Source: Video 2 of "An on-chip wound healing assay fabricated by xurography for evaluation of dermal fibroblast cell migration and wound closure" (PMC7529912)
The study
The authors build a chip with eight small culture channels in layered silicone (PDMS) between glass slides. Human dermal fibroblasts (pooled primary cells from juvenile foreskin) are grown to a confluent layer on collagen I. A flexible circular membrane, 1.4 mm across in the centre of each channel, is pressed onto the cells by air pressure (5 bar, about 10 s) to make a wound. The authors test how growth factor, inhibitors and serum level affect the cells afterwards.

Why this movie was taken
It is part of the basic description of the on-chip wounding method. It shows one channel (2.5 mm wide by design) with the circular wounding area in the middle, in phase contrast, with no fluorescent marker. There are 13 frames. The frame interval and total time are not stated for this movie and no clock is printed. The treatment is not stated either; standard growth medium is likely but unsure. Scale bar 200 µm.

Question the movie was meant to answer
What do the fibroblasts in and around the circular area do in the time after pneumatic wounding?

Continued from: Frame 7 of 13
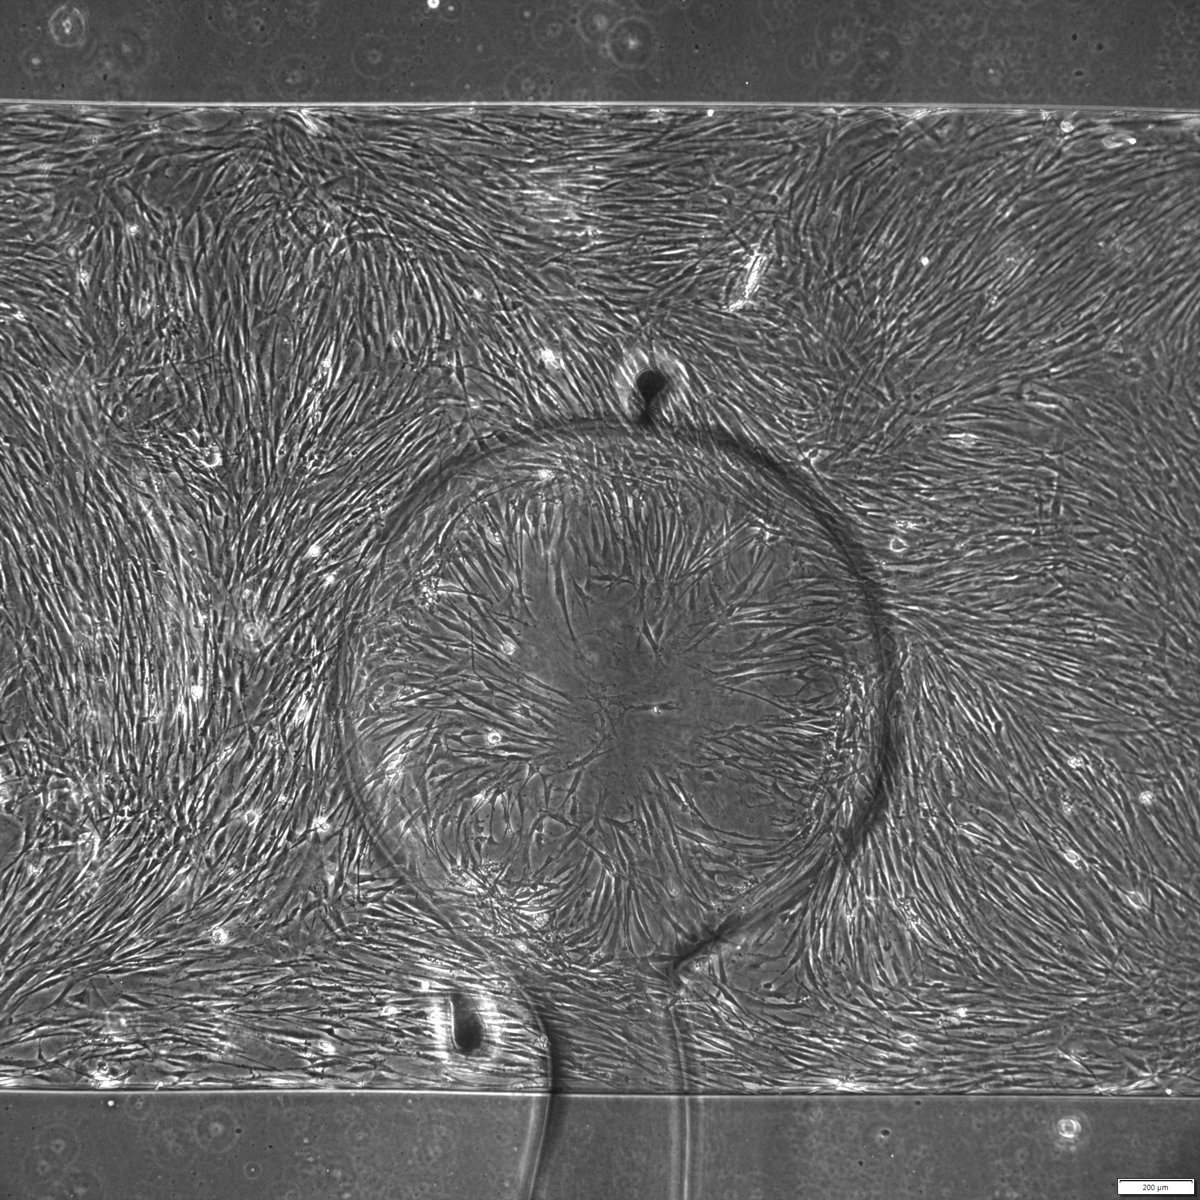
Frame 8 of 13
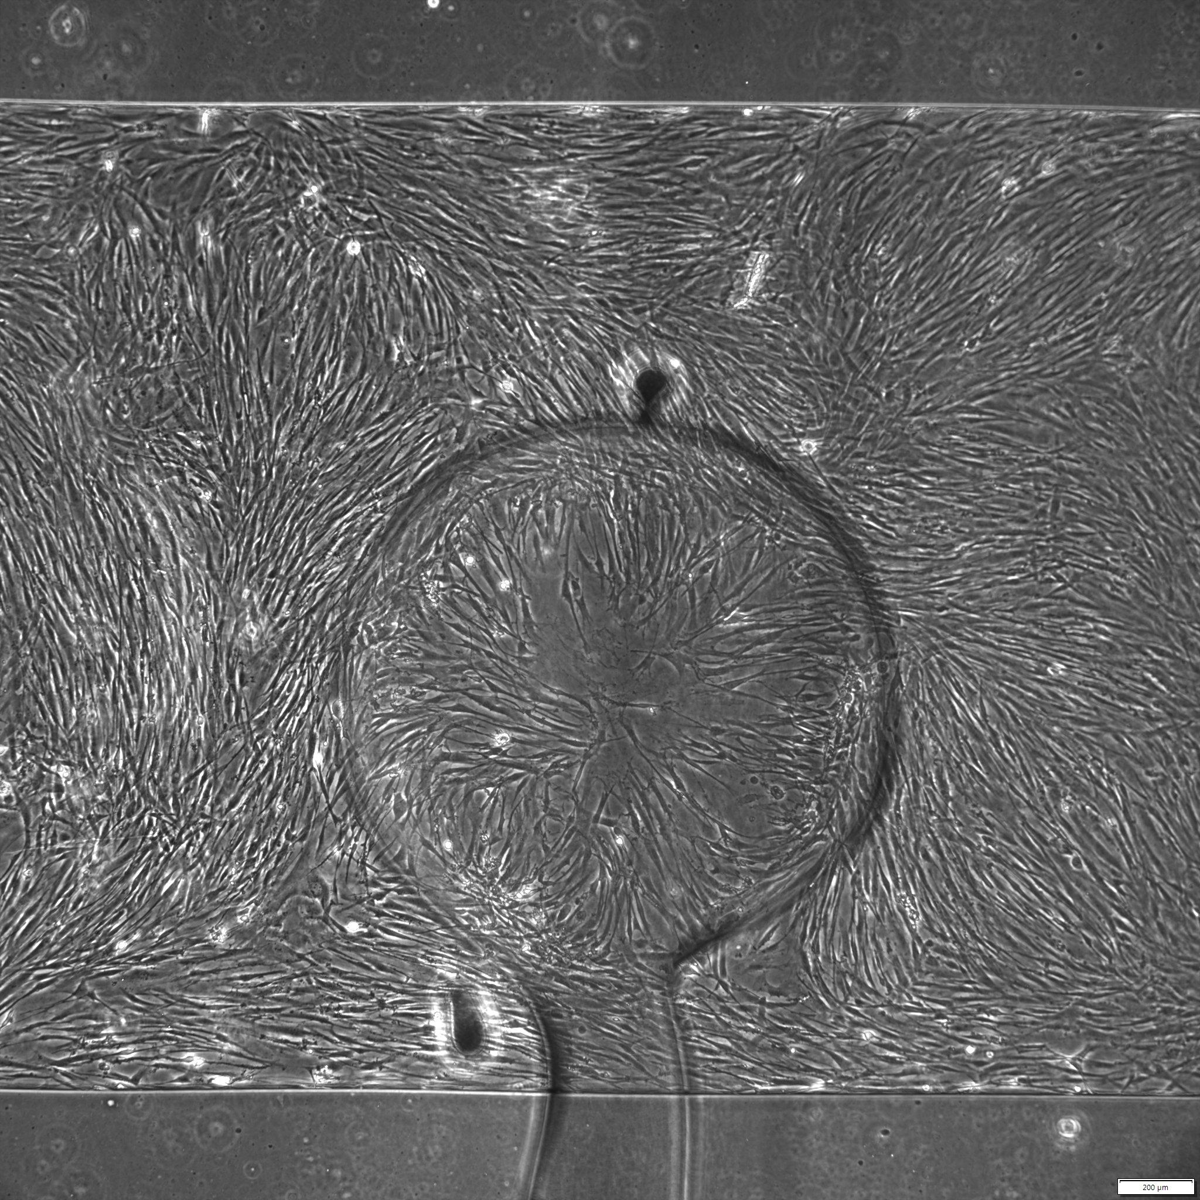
The fibroblasts have begun to bridge the wound. Long, thin processes from the left, right and lower fronts now meet or nearly meet close to the centre, so the single bare patch is breaking into smaller pockets. Leaders reach across before the ground behind them is filled: bare or thinly covered substrate remains above left of the meeting point, just below it and toward the lower right. This again fits individual crawling rather than ring contraction. Whether opposing cells retract, slide past each other or align on contact cannot yet be told.

Cells on the left are more closely packed and point inward, so followers are probably still arriving. New bright, rounded cells have appeared inside the ring, and they remain frequent outside it, so division may be adding cells in both places.

Just outside the lower left rim, where differently aligned domains meet, flattened, branched cells are exposed. This junction was already sparse in frame 1 and has shown very flat cells since frame 4. A similar triangle outside the lower right rim has become thinner during the invasion. Emigration into the wound may have deepened these gaps, but it did not choose where they lie; the misfit between domains probably did.

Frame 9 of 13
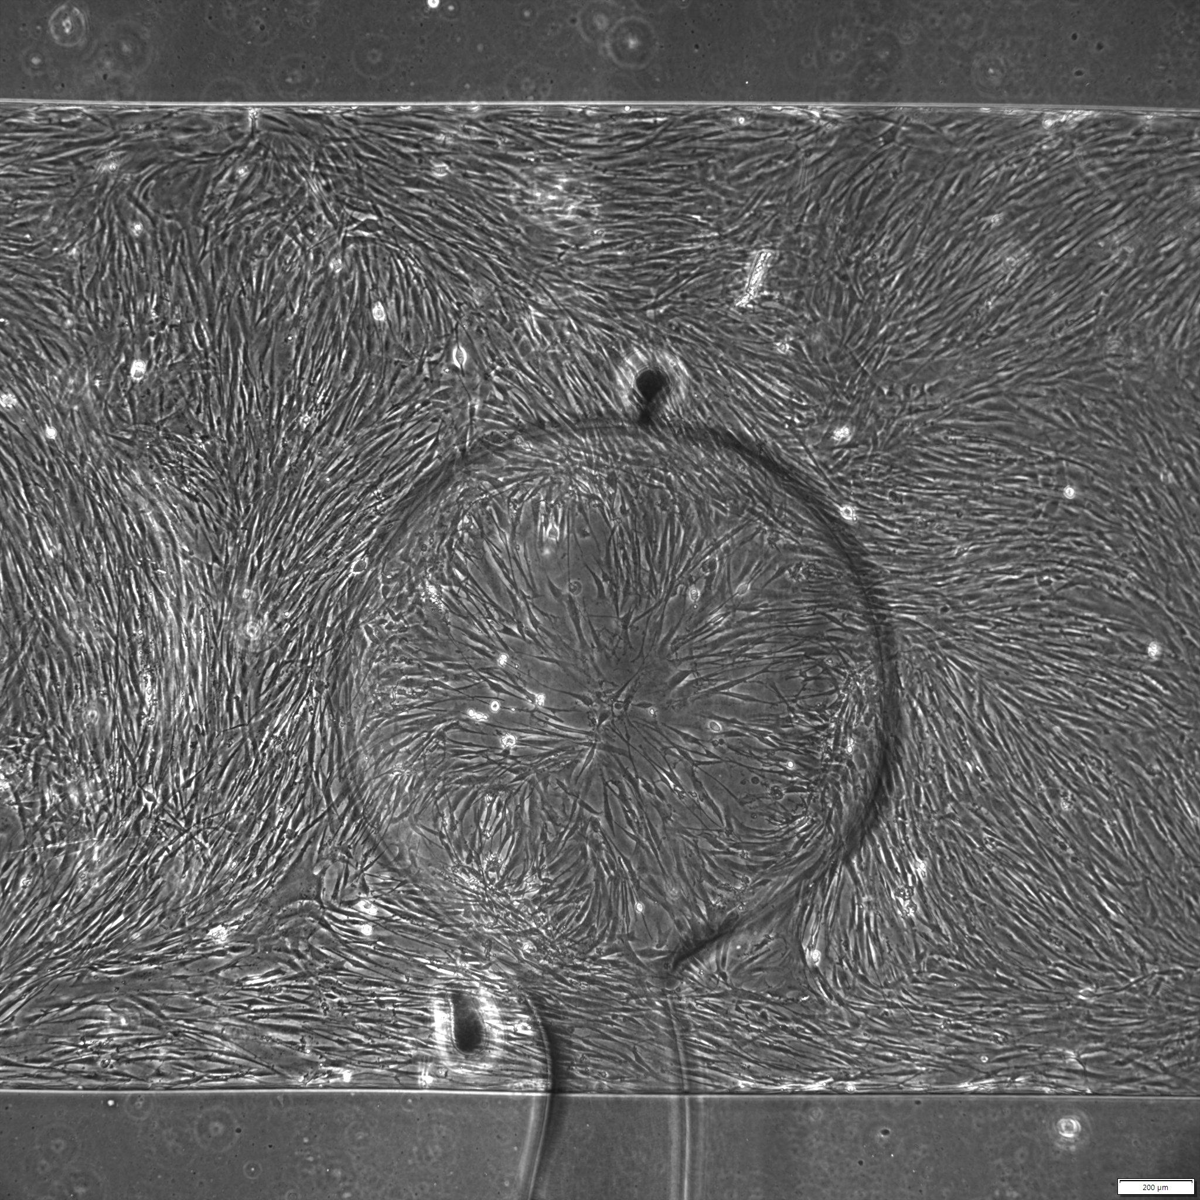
The fibroblasts have now met across the wound: spindles from all flanks converge on the centre, with short, branched cells where they meet. The large pocket above left of the meeting point is crossed by long cells and processes, leaving thinly covered patches just above the centre and toward the lower right. No broad recoil follows contact. The radial pattern persists, so the new cells have not yet realigned into shared domains.

Several bright, rounded cells now cluster in the left part of the repopulated area. One is the body that has lain there since frame 1; the others are new, more than in any earlier frame, while rounded cells are still frequent outside. Some lie as doublets, which fits division, since space and spreading can favour cell-cycle entry. Others look beaded, as blebbing or dying cells do, and no daughters can be followed.

The loosened spot outside the lower left rim persists as a small triangle, with cells curving around it. The sparse triangle outside the lower right rim also persists. Both sit where they did at the start, which favours alignment conflict as the reason for their place. In 3T6 fibroblasts, density also falls at negative alignment defects, without collective migration and probably through shape-dependent division (PMC10372565), so cells need not have left.

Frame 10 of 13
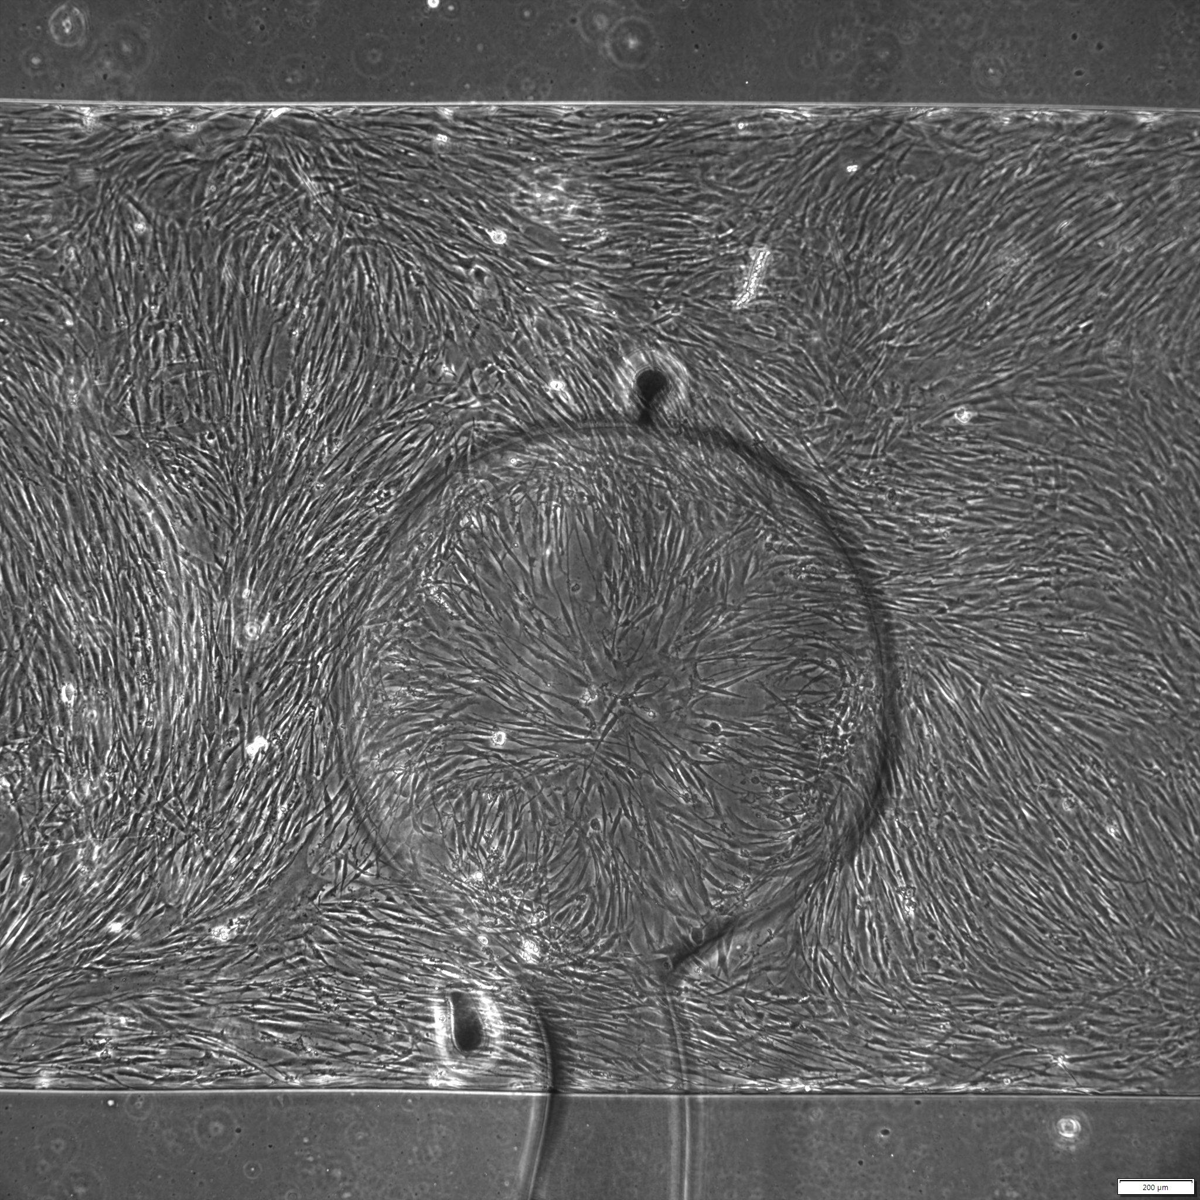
The fibroblasts have moved from closing the wound to filling it in. More spindles now occupy the thin patches just above the centre and toward the lower right, though both remain sparser than the surrounding ring. Cells still radiate from the meeting point, so contact has neither driven them back nor merged the opposing streams into one direction. Near the right rim, cells curve around an eye-shaped patch. This is not a new swirl: it has been a thin pocket between two streams since frame 4 and is now being filled.

Most of the bright, rounded cells clustered on the left are gone, leaving there only the body present since frame 1, and another lies near the centre. Rounded cells have also become much rarer in the surrounding sheet. Such brief rounding in one frame fits mitosis followed by re-spreading, and its decline fits renewed crowding, but without visible daughters, detachment remains possible.

Outside the lower left rim, the cells arching below the sparse triangle have dispersed, and the thin area has extended downward and leftward between the differently aligned domains. Its persistence since before the invasion supports alignment conflict, although continued emigration could also contribute.

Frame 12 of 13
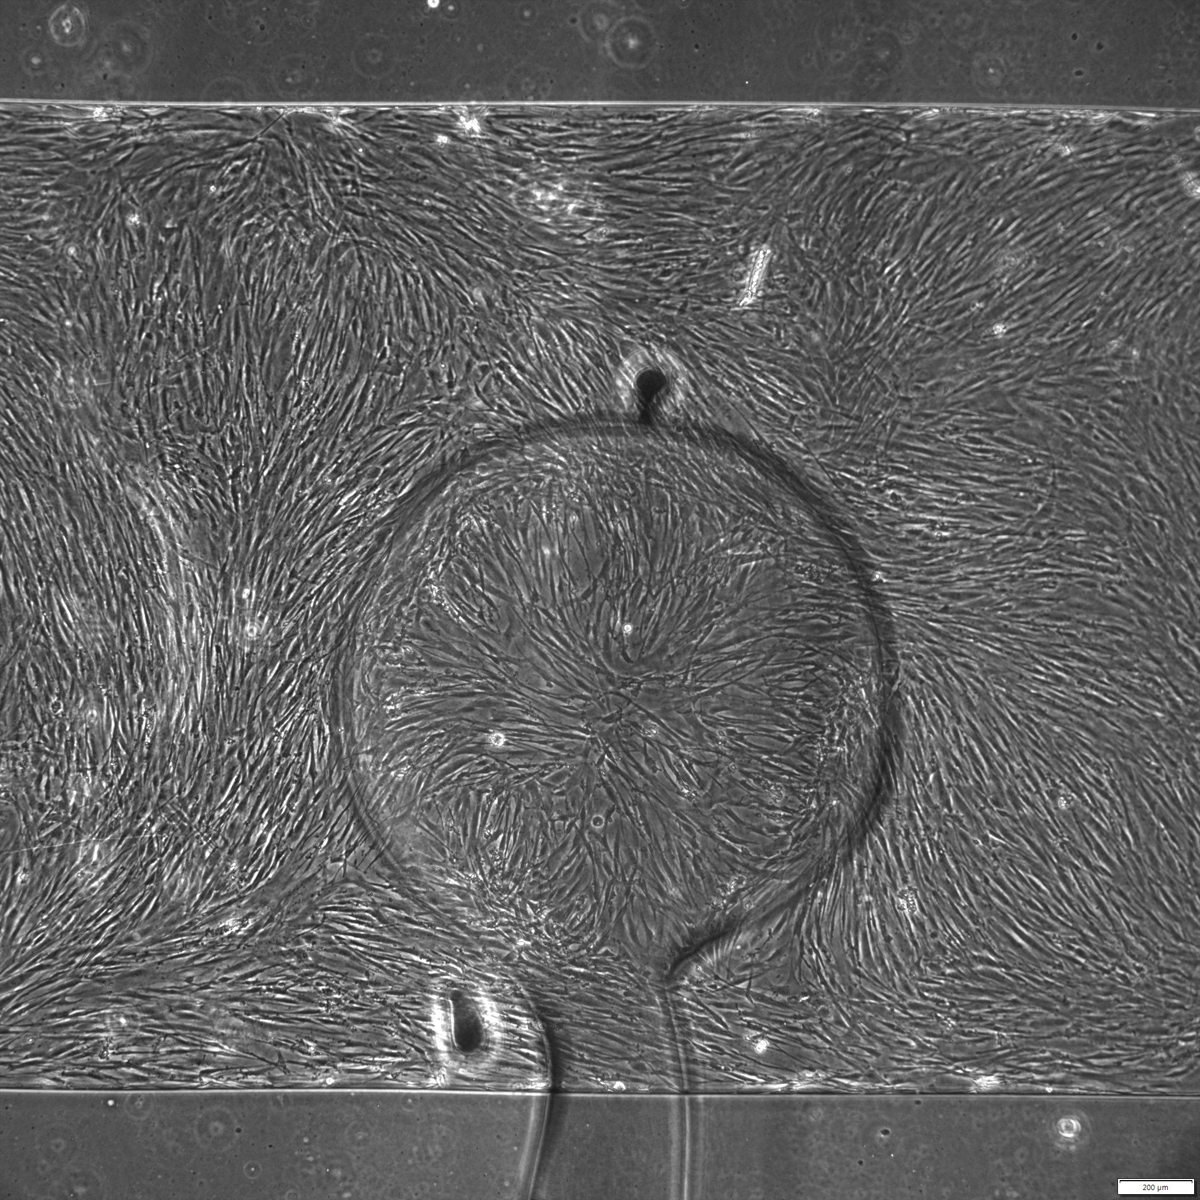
The fibroblasts have closed the last thin patches and are settling. Spindles largely cover the thin patch toward the lower right, while the one just above the centre remains slightly sparse. Spindle density inside has levelled off since frame 10 at very roughly three quarters of the surrounding sheet's, though the overlying membrane may dull the contrast. Both inside and outside, cells change less from one frame to the next than during the invasion, as expected when crowding restores contact inhibition. Cells still radiate from the meeting point, but the innermost streams have begun to bend and join, so realignment has barely started. The eye-shaped patch near the right rim is now simply filling with spindles.

Outside the lower left rim, cells from the adjoining domains have moved into the sparse triangle and its thin extension, leaving a narrow, thin band along the junction. The triangle outside the lower right rim has also partly refilled. The misfit between domains probably fixed where these gaps lay, and temporary drainage into the wound may have deepened them.

One rounded body left of the centre has been present since frame 1, moved only by its neighbours, so it is a dead or loosely attached cell rather than a mitosis. Another has appeared just above the centre; its fate is unclear.

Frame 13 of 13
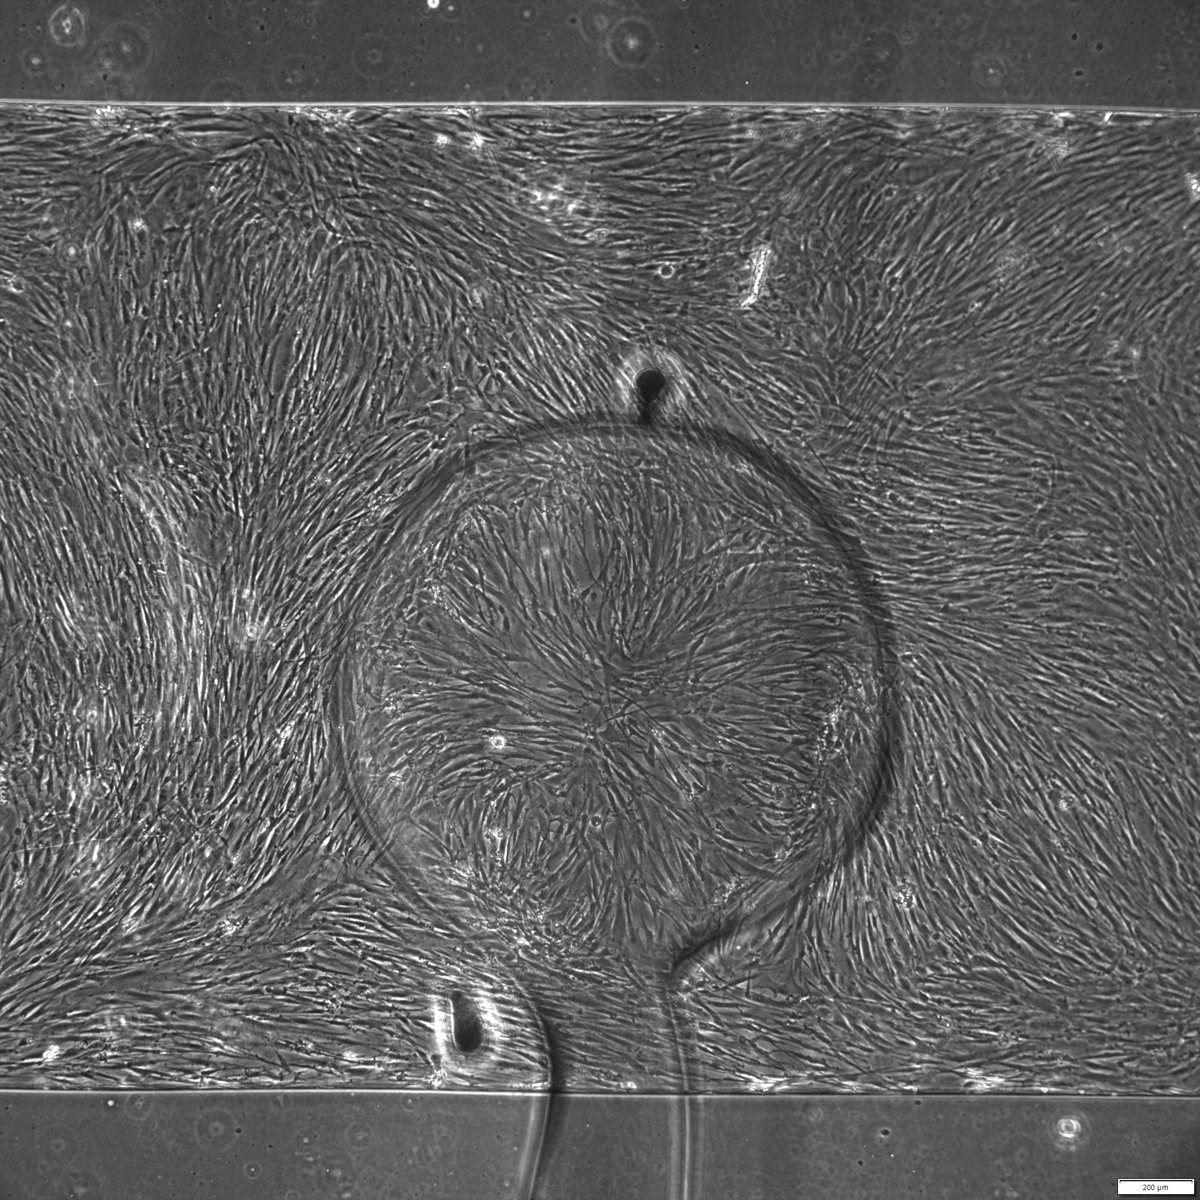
The fibroblasts have essentially finished repopulating the wound and are now making small adjustments within a crowded layer; cells inside and outside shift less than in the preceding intervals. Spindles cover the formerly sparse patch just above the centre, and only small thin spots remain. Most cells still converge on the meeting point, so the layer has regained cover without regaining the surrounding sheet's longer-range alignment. The radial order is a record of inward migration, and crowding probably preserves it because packed spindles have little room to turn. Only the innermost 200 µm or so is less radial than at first contact, where some cells from different flanks have joined into bent streams. In other spindle-cell layers such defects can reorganise slowly, and this may be the start of it.

Outside the lower left rim, a thin band still marks the junction, and the domains still meet at an angle. This supports a standing misfit between them; any part played by drainage into the wound remains unproven.

The rounded cell above the centre is gone, by re-spreading or detachment, while the one to the left, in place since frame 1, remains round and is probably dead or loosely attached. Migration clearly drove closure; division's contribution to the final density remains unresolved.

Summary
Dermal fibroblasts form a crowded sheet of aligned spindles, and losing neighbours gives edge cells free substrate to crawl into. No clock or interval is given, so times are frame numbers. In frame 1 the pressed disc was nearly bare, about 1.3 mm across, and the surrounding sheet intact apart from two sparse domain junctions. By frame 2 cells were entering around nearly the whole rim, probably including displaced cells from crumpled rim material. In frames 4–7 elongated cells advanced as a ragged, comb-like front, with followers filling in behind; the lower left lagged, then caught up. The average step rose from about 40 µm per frame to about 90 µm by frame 6. Processes bridged the centre in frame 8, and opposing cells met in frame 9 without broad recoil. In frames 10–13 the last thin patches filled, density levelled off somewhat below the sheet's, movement declined everywhere and the radial pattern largely remained. Individual crawling guided by contact inhibition, probably driven by Rac, Arp2/3 and integrins as in other fibroblasts, explains this better than purse-string contraction. Brief cell rounding was commonest in frames 6–9, so proliferation probably added cells, but divisions could not be followed.

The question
After wounding, the surrounding fibroblasts stay attached, invade the cleared disc from all sides, meet near its centre and refill it. The movie answers this clearly for closure: frame 1 shows the cleared disc, frames 2–7 the invasion, frames 8–9 bridging and contact, and frames 10–13 filling. It answers only partly how closure happens. The ragged front supports individual migration, but no molecule is labelled, individual cells cannot be tracked reliably, and migration and division cannot be separated quantitatively. It gives distance per frame but no speed, because the interval is unknown, and says nothing about growth factor, inhibitors or serum, since one channel of unstated treatment is shown.

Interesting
1. The healed patch keeps a radial, aster-like order through frame 13, even on the left, where cells outside run along the rim; only the innermost 200 µm or so loosens after contact. Crowding may lock in migration history. The pattern is clear; the cause is moderately likely. Longer imaging with orientation mapping, with and without myosin inhibition, would test it.

2. Bright, rounded cells, most seen in one frame only, become commoner in the sheet at frame 6 and in the wound by frames 7–9, then fall to about a third or less by frames 12–13 as cover is restored. Some lie as doublets. A burst of division that ends with crowding would explain this and the refilling without lasting loss from the sheet, but dying cells or inflow from outside the field could contribute. Confidence is moderate. Nuclear counts, EdU and mitomycin C would test it. The persistent rounded body left of centre is no evidence for mitosis: it lay there in frame 1 and was only nudged by arriving cells.

3. Two sparse triangles outside the lower rim mark where domains meet at an angle. Both were there in frame 1, the lower right one thinned most around frames 6–8, and both outlast closure. Domain misfit probably sets their place, while drainage into the wound may deepen them. In 3T6 fibroblasts, low density at negative defects was attributed to shape-dependent division rather than migration (PMC10372565). Confidence is moderate; nuclear tracking in wounded and unwounded channels would test it.

